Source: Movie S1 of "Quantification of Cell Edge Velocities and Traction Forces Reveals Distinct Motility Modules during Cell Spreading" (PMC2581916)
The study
The authors place suspended mouse embryonic fibroblasts on fibronectin-coated surfaces and film them during a cell spreading assay. They measure the velocity of the edge around the whole cell and the force on the substrate, follow the actin-related protein VASP, and test drugs acting on actin polymerization and myosin regulation.

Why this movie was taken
It is the basic example of the assay and the raw material for the edge analysis; no drug treatment is mentioned. One immortalized mouse embryonic fibroblast is shown in three panels: bright field (left), total internal reflection fluorescence, TIRF (middle), and their overlay (right; bright field red, TIRF green). According to the methods, cells are loaded with the dye calcein red-orange; TIRF excites only dye within about 100 nm of the glass, so it shows the parts of the cell closest to the surface. 20× objective. The printed clock runs from 0 to 468 s, about 2 s per frame. Scale bar 20 µm.

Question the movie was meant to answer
How do the cell's close-contact area and its edge change over time on fibronectin, and how does the edge seen in TIRF compare with that in bright field?

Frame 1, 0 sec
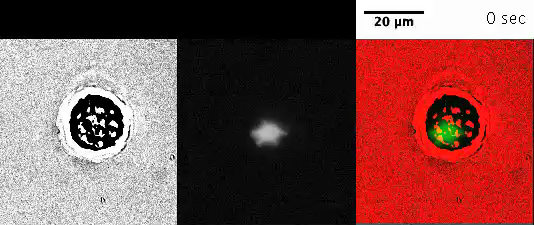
This fibroblast has just begun to convert from a suspended sphere into an adherent, flattened cell. Its body is still round, about 18 µm across inside its bright refractive rim, and calcein lights up only a small basal patch, roughly 12 by 9 µm and off-centre beneath the body. Most of the underside therefore still curves away from the glass, beyond the reach of TIRF. The dye fills the cytoplasm, so this patch reports where the membrane lies close to fibronectin, not where adhesion proteins have gathered.

The patch is already angular, with several short points. Probably these are small protrusions, blebs touching down, or local adhesions that hold the membrane near the glass, rather than passive settling, which should leave a smoother disc. Another fibroblast in the same study has a similarly ragged early patch and is described as blebbing.

In other work, fibroblasts on fibronectin need Rac to form lamellipodia, the sheets pushed out by branched actin, although Rac-deficient cells still spread by filopodia (PMC3817791). VASP supports filament elongation, while myosin II pulls on the network and loads the adhesions. Spreading is usually divided into initial attachment, fast radial spreading and a slower contractile phase (PMC6310885).

The assay asks how this contact edge advances, and whether bright field reports the same edge. At this moment it does not: the bright-field outline marks the overhanging body, well outside the true contact.

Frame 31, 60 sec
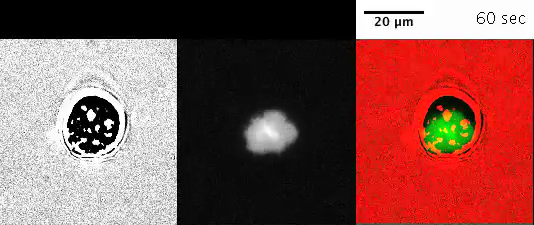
The fibroblast is still in tentative attachment: its contact edge pushes out and pulls back locally while the whole patch grows. Contact expands from about 12 by 9 µm to 18 by 15 µm, roughly tripling in area, with a gain of some 40% in the first 20 s and a doubling by 40 s. Individual points are short-lived. One seen at the start draws back about 1 µm within 12 s, another juts out nearly 2 µm by about 22 s and loses 0.7 µm by 30 s, and others retreat about 0.5 µm between 42 and 54 s.

Such cycles of 10 to 20 s do not fit passive settling or steady membrane peeling. They could be blebs, which another fibroblast in this study shows at the same stage, or small actin-driven protrusions; the calcein signal cannot tell these apart, and the bright rim hides the membrane in bright field. By 60 s the points have given way to broader lobes.

The body remains round, so the underside is mostly closing onto the glass rather than extending a wide lamella. Contact now reaches the body outline along the flanks and one end, but the opposite end still overhangs by about 4 µm. A brighter central streak appears from about 50 s, perhaps membrane drawn closer to the glass, though the thick cytoplasm above may add light.

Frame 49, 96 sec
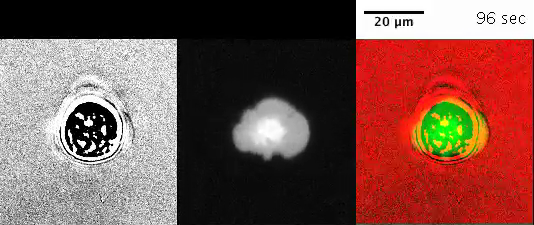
The fibroblast switches to fast, one-way spreading, and most of its contact edge stops flickering and advances together. The switch is under way between about 50 and 70 s along the overhanging end and both flanks, where the edge peaks at about 0.15 µm/s and no longer pulls back. Contact grows to about 26 by 21 µm, doubling its area in 36 s. The flanks and the overhanging end each advance about 4 µm, or 0.1 µm/s. Roughly a quarter of the perimeter does not join: it gains less than 2 µm and keeps a notched edge with a small tongue.

The main body's overhang closes at the leading end and flanks by about 90 s, and by 96 s the flanks extend 3 to 4 µm past the dark body. Membrane peeling alone cannot easily explain contact outside the body, so Arp2/3-driven lamellipodial protrusion becomes the better explanation. Lobes merging into a smoother front suggest that neighbouring protrusions are joining; the slow side probably has less actin assembly or weaker adhesion, and the body still overhangs it.

The mismatch between edges has reversed along the flanks: the prominent bright-field rim now understates the contact, where the thin margin shows only faintly. The central streak broadens into a patch beneath the thick body.

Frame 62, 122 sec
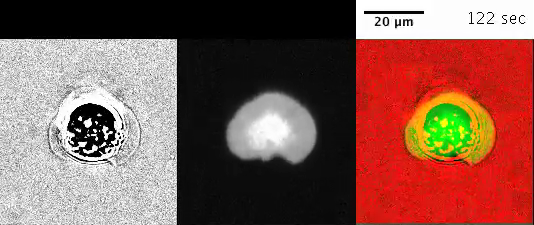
The fibroblast is now in sustained, polarised spreading, with a nearly continuous lamellipodial front around three sides of the body. Contact grows from about 26 by 21 µm to 30 by 25 µm. Both flanks and the leading end advance about 2 µm, or 0.08 µm/s, slightly slower than before, and no part of the front pulls back. A dent between two lobes fills by about 114 s, leaving a smooth arc, as expected if neighbouring actin networks merge and keep polymerizing. The middle of the notched side barely moves while the lobes beside it grow past it. One end of that lagging stretch starts to advance as the fast front lengthens sideways into it, so protrusion probably spreads along the margin from active neighbours, while adhesion or actin assembly stays weak farther in.

Beyond the leading end, a faint out-of-focus cap of the body, present since the start, still lay outside the contact at 96 s. It fades as contact advances, perhaps a bleb being absorbed or retracted.

Bright field now resolves the thin flank margins, matching TIRF closely, but the body still overhangs the notch. The dark body narrows slightly, consistent with flattening.

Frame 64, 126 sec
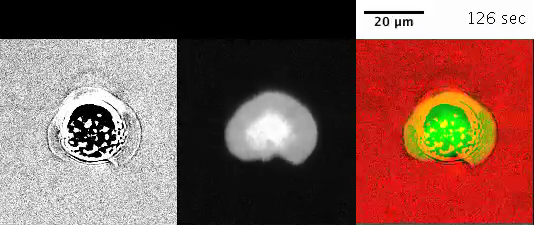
The fibroblast keeps spreading in the same polarised pattern, with no sign yet of a pause or retraction. Each flank advances roughly 0.3 to 0.4 µm in 4 s, widening the contact from about 30 to 31 µm. That is 0.08 to 0.1 µm/s, but at any one place the step is close to the smallest that can be resolved, so it cannot show whether the edge has sped up since the last interval. The leading end gains about 0.3 µm, and the notch with its small tongue barely moves beneath the overhanging body.

Both flanks move outward together while the notch stays almost still, which fits continuous actin assembly along the established front better than a whole-cell shift. Myosin-driven pulling, if present, is not yet strong enough to reverse the edge anywhere visible. In bright field, the thin flank margins move out with the TIRF edge, so the two methods still agree there and disagree only at the notch.

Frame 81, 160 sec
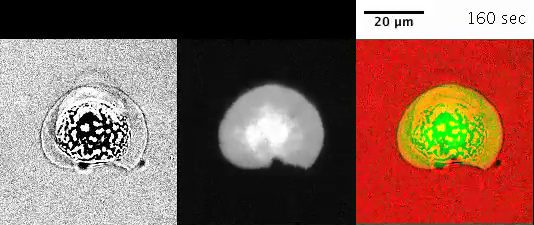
The fibroblast is still spreading rapidly, and its rounded body is now visibly flattening as its cytoplasm feeds the expanding skirt. Contact grows from about 31 by 25 µm to 36 by 29 µm, roughly a third more area. The flanks and leading end each advance a little over 2 µm, or 0.07 µm/s, so the gradual slowing from the peak of 0.1 µm/s continues. No edge reverses, which fits sustained actin assembly without dominant myosin-driven retraction.

The body's thick bright rim thins, especially toward the leading end, while its dark centre breaks into a coarse texture that spreads wider. Less refraction from a lower body would do this, though strong contrast exaggerates it. Probably, folded surface membrane is unfolding to supply the new area.

At the notch, the larger lobe's fast front keeps lengthening sideways into the lagging stretch, and the small tongue merges into it, leaving one sharp cleft. The cleft's apex hardly moves while both lobes advance, so its depth grows from about 2 to 3 µm by local failure to protrude rather than by retraction. Bright field now resolves a thin margin matching TIRF at the leading end too; only the cleft remains overhung, by roughly 2 µm.

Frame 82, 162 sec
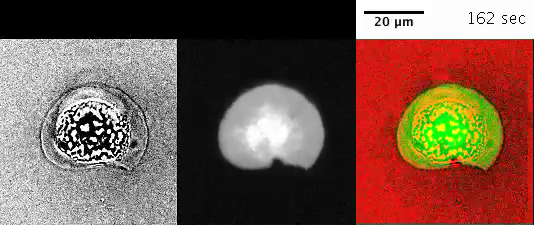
The fibroblast keeps spreading without a pause, although no single stretch of its edge moves enough to see in these 2 s. Its calcein-lit contact stays about 36 by 29 µm, with the same smooth front and sharp cleft. Averaged around the whole margin, the edge still gains about 0.1 µm and the area about 1.5%, the same step as in the preceding moments. That fits uninterrupted actin assembly, and there is still no sign of myosin-driven pulling overcoming it.

The darker bright-field background and the greater dominance of calcein in the overlay do not mean closer adhesion, because the TIRF signal itself is unchanged. The dark spots by the cleft and lobe tip vanish while others appear over the body and flank, yet the contact edge does not respond, so they are probably not adhesions or blebs. The body's coarse texture largely persists, as expected from stable, thick cytoplasm rather than random noise.

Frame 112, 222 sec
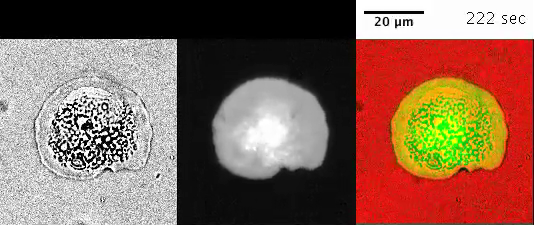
The fibroblast is leaving fast spreading, and its lagging side catches up as the rest of the edge slows. Its contact grows from about 36 by 29 µm to 39 by 34 µm, nearly a third more area in 60 s, but the mean edge speed falls from about 0.05 to 0.02 µm/s. The flanks and formerly leading end gain only 1 to 2 µm, and one flank nearly stalls after about 182 s. Possibly membrane tension is limiting protrusion as surface folds are used up, or myosin II contributes. In spreading epithelial cells, tension becomes almost constant as excess membrane is spent (PMC3728925), so a rise here is only a guess.

The larger lobe beside the cleft advances fastest, 3 to 4 µm, and pushes the cleft's apex sideways and outward by about 4 µm, making it shallower. Much of the lagging stretch has therefore been recruited into protrusion late rather than being permanently unable to protrude. The bright-field overhang there largely disappears, so both methods now trace nearly the same edge.

The textured body widens by about 4 µm as the cell flattens. By 222 s the flank edges are slightly scalloped, suggesting less uniform protrusion, but no clear retraction is visible.

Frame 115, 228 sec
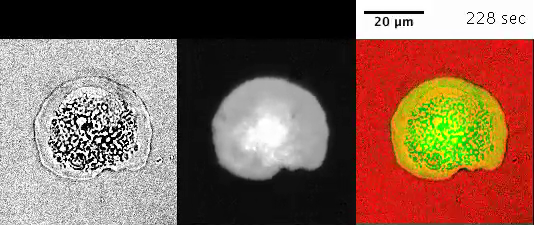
The fibroblast goes on gaining contact slowly around most of its margin, without a stall. Its calcein-lit contact reaches about 39 by 34.5 µm, and the area grows by about 1.4% in 6 s. Averaged over the whole edge, that is about 0.1 µm, or 0.02 µm/s, the same slow rate as just before. The larger lobe beside the cleft, the smaller lobe's corner and the shoulder next to the formerly leading end gain about 0.2 µm each. The flanks gain 0.1 µm or less, and the edge inside the cleft does not move. Actin assembly therefore still slightly outpaces whatever opposes it almost everywhere except in the cleft.

Within the cleft, the dark bright-field fringe lengthens along the rim, from roughly 4 to 7 µm. The fringe lies where the thick textured body comes almost to the contact edge with little lamella in front, so it probably marks a steep margin, though slight refocusing could also strengthen it. The contact does not pull back beneath it, so this is not evidence of myosin-driven retraction.

The flank scallops do not deepen, so they probably reflect minor unevenness in protrusion. Elsewhere, bright field and TIRF still trace the same edge.

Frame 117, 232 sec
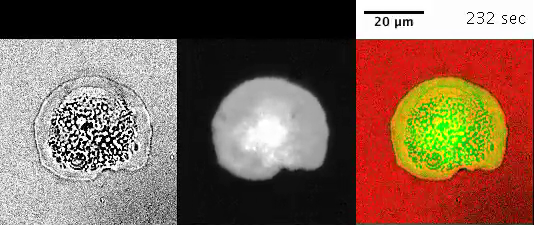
The fibroblast keeps creeping outward too slowly to see at any one place in these 4 s. Its contact stays about 39 by 35 µm, but averaged around the whole margin the edge gains about 0.07 µm (0.016 µm/s) and the area just under 1%. Actin assembly therefore still narrowly outpaces membrane tension and rearward flow of the network. The unchanged lobes and cleft rule out a sudden myosin-driven pullback.

The dark bright-field fringe in the cleft shortens slightly without any change in the contact beneath it, so its length may partly vary with lighting or focus.

A passing shadow, probably from something floating in the medium, briefly hides one flank in bright field while its calcein-lit contact stays steady. The cell therefore did not lift or respond there, and TIRF preserves the edge where bright field temporarily loses it. Otherwise the two edges still agree.

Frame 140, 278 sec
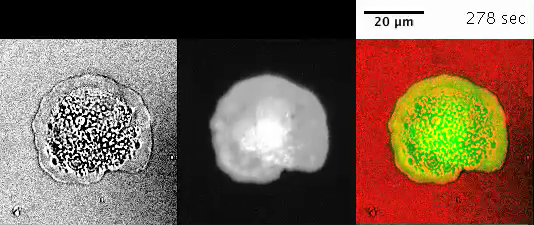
The fibroblast has left fast spreading for a slow, uneven creep, in which parts of its edge advance while others stall. Over 46 s its contact grows from about 39 by 35 µm to 40 by 37 µm, less than a tenth in area, and the mean edge speed falls to about 0.01 µm/s. The larger lobe beside the cleft gains about 1.2 µm, the formerly leading end and the smaller lobe's corner somewhat under 1 µm, one flank about 0.3 µm, and the other almost nothing.

Inside the cleft the edge makes a small cycle: it pushes out about 1 µm until about 256 s, then draws back about 0.5 µm by 278 s. It is brief and local, and myosin pulling, loss of adhesion or network rearward flow could each produce it. Elsewhere the advance is gradual, but by 278 s the outline is more scalloped, and a shoulder above the stalled flank has flattened. Probably actin assembly is now nearly balanced by membrane tension and rearward flow, so small local differences shape the edge.

The textured body broadens slightly, and rounded dark inclusions persist near its margin, probably vesicles or organelles. Mottled dimmer calcein under the larger lobe suggests dye-excluding organelles or small lifts of the basal membrane. Bright field and TIRF still trace nearly the same edge.

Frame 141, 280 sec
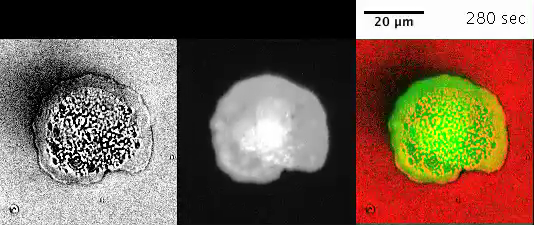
The fibroblast makes no resolvable move in these 2 s. Its calcein-lit contact stays about 40 by 37 µm, with the same scalloped flank, flattened shoulder and cleft. At the recent creep of up to 0.02 µm/s, the edge would advance only about 0.04 µm, too little to detect, so actin assembly may be continuing slowly or may be fully balanced by membrane tension and network rearward flow. A sudden myosin-driven retraction of a micrometre or more is ruled out, but a slow one is not.

A shadow, probably from something drifting above the cell, darkens one flank and part of the formerly leading end in bright field and extends well beyond the cell. The calcein signal beneath it does not change, so the lamella has neither thickened, ruffled nor lifted detectably from the fibronectin. Bright field partly loses the margin there while TIRF still defines it, as in the earlier shadow; elsewhere the two edges agree.

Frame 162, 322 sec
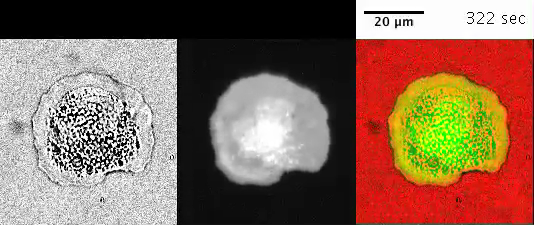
The fibroblast continues its slow creep, with most of the new contact added by the larger lobe beside the cleft. That lobe advances nearly 1 µm in 42 s (0.02 µm/s), while the formerly leading end and the flank beside the smaller lobe gain about 0.4 µm each. The flank beside the larger lobe barely moves, and contact reaches about 40 by 38 µm. Averaged around the margin, the speed is below 0.01 µm/s, so actin assembly probably only just exceeds membrane tension and network rearward flow along most of the edge.

The smaller lobe's cleft edge makes a brief cycle: it creeps out about 0.3 µm until about 298 s and returns by 308 s. As it returns, the dark bright-field fringe along it thickens and lengthens to roughly 9 µm. Here the textured body lies only about 2 µm behind the edge, so the fringe probably marks a steep margin left when the thin lamella in front of it withdraws; a ruffle or focus change could add to it. The step between the lobes remains.

Behind the larger lobe's edge, a dimmer calcein arc becomes clearer, perhaps from slight membrane lift or dye-excluding organelles. With the shadow gone, bright field and TIRF edges again agree closely.

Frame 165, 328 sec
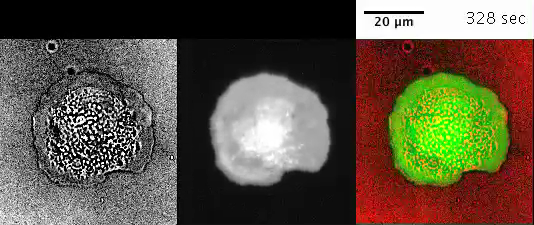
The fibroblast makes no resolvable local advance or retraction over these 6 s, holding its calcein-lit contact at about 40 by 38 µm with the same scallops, lobes and deep cleft. At the larger lobe's recent 0.02 µm/s, the edge would gain only about 0.1 µm, too little to see at one place. Slow actin assembly and a near balance with membrane tension and rearward flow look much alike on this timescale; only a sudden contraction is excluded.

The dark bright-field fringe along the cleft stays about 9 to 10 µm long despite large changes in background brightness. This makes lighting alone a weaker explanation and favours a steep margin, where the thick body comes almost to the edge, though focus could still contribute.

A rounded feature, about 5 by 7 µm, persists in the flank lamella on the smaller lobe's side, varying in contrast with the lighting. The calcein beneath it does not change, so it probably lies above the basal layer, perhaps as a membrane fold or vacuole.

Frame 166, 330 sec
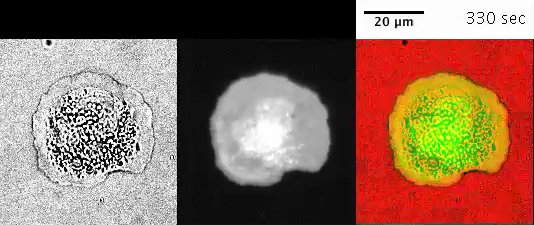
The fibroblast makes no resolvable move in these 2 s. Its calcein-lit contact stays about 40 by 38 µm, with the same scallops, lobes and deep cleft. At the recent creep of up to 0.02 µm/s, actin assembly would advance the edge only about 0.04 µm, too little to detect. The stillness therefore cannot separate slow protrusion from a balance with membrane tension and rearward flow; it excludes only an abrupt contraction.

A dark spot beside the formerly leading end disappears while the lamella there keeps its shape, so it was probably drifting debris rather than a bleb or adhesion. The much brighter bright-field background makes the thin margin stand out without any matching change in calcein, and the two edges still agree.

The cleft's dark fringe looks weaker and somewhat shorter in this brighter field, about 8 µm, so its apparent length depends partly on the lighting. A dark edge persists under both conditions, and the textured body still lies close behind it, so a steep margin there remains the better reading.

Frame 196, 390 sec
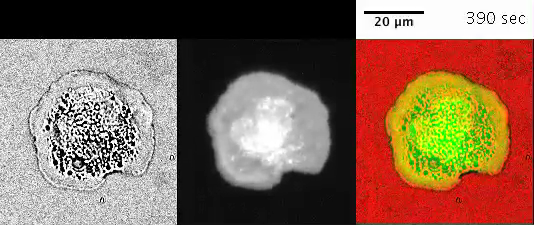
The fibroblast continues its slow creep, but the sites of advance shift and small retractions now appear among them. Part of the previously stalled flank beside the larger lobe bulges nearly 1 µm over 60 s, the larger lobe gains about 1 µm (both roughly 0.02 µm/s), and the smaller lobe's corner pushes out about 0.8 µm. The formerly leading end gains up to 1 µm along its shoulder and little at its tip, while most of the opposite flank stays put. Contact reaches about 41.5 by 40 µm.

Just below the new bulge the flank first advances about 0.3 µm, then pulls back about 0.5 µm between 360 and 390 s, so the shallow concavity there forms partly by retraction. Neighbouring segments thus move in opposite directions. Probably shifts in actin assembly, adhesion, rearward flow or local myosin pulling decide which segment advances; nothing here separates them.

The textured body barely widens at the flank, so the gain comes from thin lamella. The central calcein becomes patchier and more branched, perhaps as basal membrane height or organelle positions change. The cleft's fringe stays dark and thick even against a bright background, as expected of a steep margin. Bright field and TIRF still agree, apart from a passing shadow that hid the flank in bright field only.

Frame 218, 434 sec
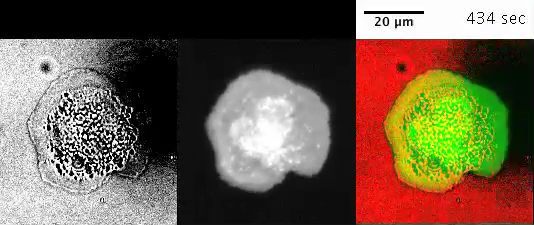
The fibroblast's slow creep now narrows its long-stalled cleft from both sides. Mostly after about 404 s, the smaller lobe's edge beside the cleft advances 1 to 1.5 µm and the larger lobe's side pushes in about 1 µm. The apex between them does not move, so the broad step becomes a narrower, rounded notch of about the same depth, nearly 4 µm. Along the advancing smaller lobe, the thick dark fringe gives way to a thin margin line with new lamella behind it, while a short fringe remains at the apex. This supports a steep edge that flattens once protrusion resumes, rather than lighting or focus alone; probably local adhesion or actin assembly recovered there but not at the apex.

Elsewhere, the larger lobe and formerly leading end gain about 0.6 µm each. The lower part of the smaller lobe's flank draws back slightly, by about 0.3 µm, near the limit of what can be resolved. Contact reaches about 42 by 41 µm. The opposite flank loses its small scallops, and its bulge sharpens into a corner between straighter stretches. Tension between better-anchored points, perhaps from myosin II or the membrane, could produce that shape, but so could uneven protrusion.

Bright field loses the stalled flank beneath a shadow, while TIRF retains it; elsewhere they agree.

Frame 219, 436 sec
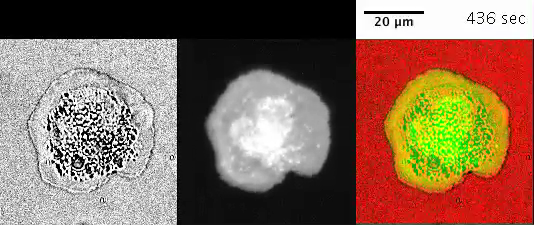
The fibroblast makes no resolvable move in these 2 s. Its calcein-lit contact stays about 42 by 41.5 µm, with the same rounded dent and flank corner. At up to 0.02 µm/s, the edge would creep only about 0.04 µm, so slow actin assembly and a balance with membrane tension and rearward flow look alike; only an abrupt contraction is excluded.

With the shadow gone, the smaller lobe's flank proves to have an intact, thin lamella reaching about 5 to 6 µm beyond the textured body. Its margin is a smooth, continuous line with no obvious bleb or large ruffle, which suggests the stall there is not a collapse of the lamella.

Bright field and TIRF again agree around most of the cell. Along this flank the bright-field line may lie slightly outside the calcein edge, by less than 1 µm. The outermost lamella could be very thin or slightly lifted, but dim dye at a blurred edge could also explain so small a gap.

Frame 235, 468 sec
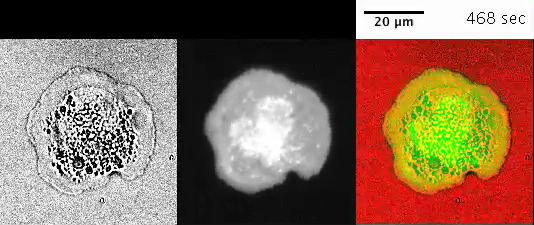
The fibroblast ends the film with protrusion and retraction side by side and little net gain: its contact stays near 42 by 42 µm, about 2% larger in area. The flank corner beside the larger lobe, the stretch of that lobe nearest the corner and the smaller lobe's edge next to the cleft each gain 0.5 to 1 µm. Meanwhile a few micrometres of the larger lobe's margin toward the cleft pull back by about 0.5 µm, and by up to 0.7 µm at most, at roughly 0.02 µm/s; TIRF and bright field both show it. The lobe is thus reshaped, with its tip shifting away from the cleft. Myosin II pulling, loss of adhesion or rearward flow outrunning actin assembly could each cause this; nothing here is labelled to decide.

The cleft keeps narrowing as its sides advance past an apex that stays fixed and keeps its short dark fringe. Probably adhesion or actin assembly remains weak at this point. Near the flank corner the textured body's margin stays put, so the gain there is thin lamella.

Across the film, contact grew about twentyfold, fastest between about 60 and 160 s. Edge reversals were frequent in the first minute, absent during fast spreading, and return in a slower form late. The two edges disagreed early, when the body overhung the glass, but now nearly coincide.

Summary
This fibroblast converts itself from a suspended sphere into a thin, adherent disc, passing through three edge behaviours. In other work, spreading is divided into initial attachment, fast radial spreading and a slower contractile phase (PMC6310885), and fibroblasts need Rac to form lamellipodia (PMC3817791). Neither actin, myosin nor adhesions are imaged here.

At 0 s only a patch of about 12 by 9 µm lies close to the glass. For about a minute its edge flickers, with short points that extend and pull back within 10 to 20 s while the underside closes onto the fibronectin. Between about 50 and 70 s most of the edge switches to steady outward movement, and a thin lamella extends past the body by 96 s. The edge advances at up to about 0.1 µm/s without reversing, then slows gradually; contact is 36 by 29 µm at 160 s. The body flattens as the lamella grows. The mean speed falls to about 0.02 µm/s by 220 s and below 0.01 µm/s after about 280 s, when segments advance, stall or pull back by about half a micrometre. About a quarter of the edge missed the switch; most of it was recruited later, and a cleft remains. By 468 s contact is near 42 by 42 µm.

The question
The movie answers this largely. Close contact grows about twentyfold: by flickering at first, fast from about 60 to 160 s, then with local, intermittent creep (0, 60, 160, 232, 330 and 468 s). Area lost to local retraction is several percent of the gain in the first minute, below one percent during fast spreading, and clearly higher again late.

The edge comparison is clear. At 0 s the bright-field outline marks the overhanging body, well outside the contact. By 96 s the contact extends beyond the prominent body rim on the flanks, and from about 122 s the thin bright-field margin largely matches TIRF. Later disagreement centres on the cleft, while TIRF keeps the edge through shadows and background changes.

One cell, coarse resolution and no actin, myosin or adhesion label leave the mechanism unresolved, and the film may end before strong contraction.

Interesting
1. The lagging stretch is invaded sideways by the larger lobe's fast front (96 to 222 s), but the cleft between the lobes stays open. It narrows after about 404 s around an apex that remains fixed to the end. Protrusion may spread along the margin from active neighbours and fail where adhesion or actin assembly is weak. The timing is measured, the cause is not. Image paxillin and actin there, and repeat on patterned fibronectin.

2. Spreading slows as the body flattens and its coarse texture spreads (160 to 232 s). The cell may be using up folded membrane. The slowing is clear; the link is a guess, since in spreading epithelial cells tension becomes almost constant as excess membrane is spent (PMC3728925). Measure tension with a membrane tether, or add membrane area or alter osmolarity during spreading.

3. Edge reversals occur early and late but not between. The early ones are fast (10 to 20 s) and could be blebs, which another cell in this study shows; the late ones are slower, such as the flank pulling back at 360 to 390 s and the larger lobe at 434 to 468 s. Early contractility could cause the late ones, but loss of adhesion could too; confidence is low. Combine adhesion and myosin markers with traction measurements, film longer, and inhibit myosin II.

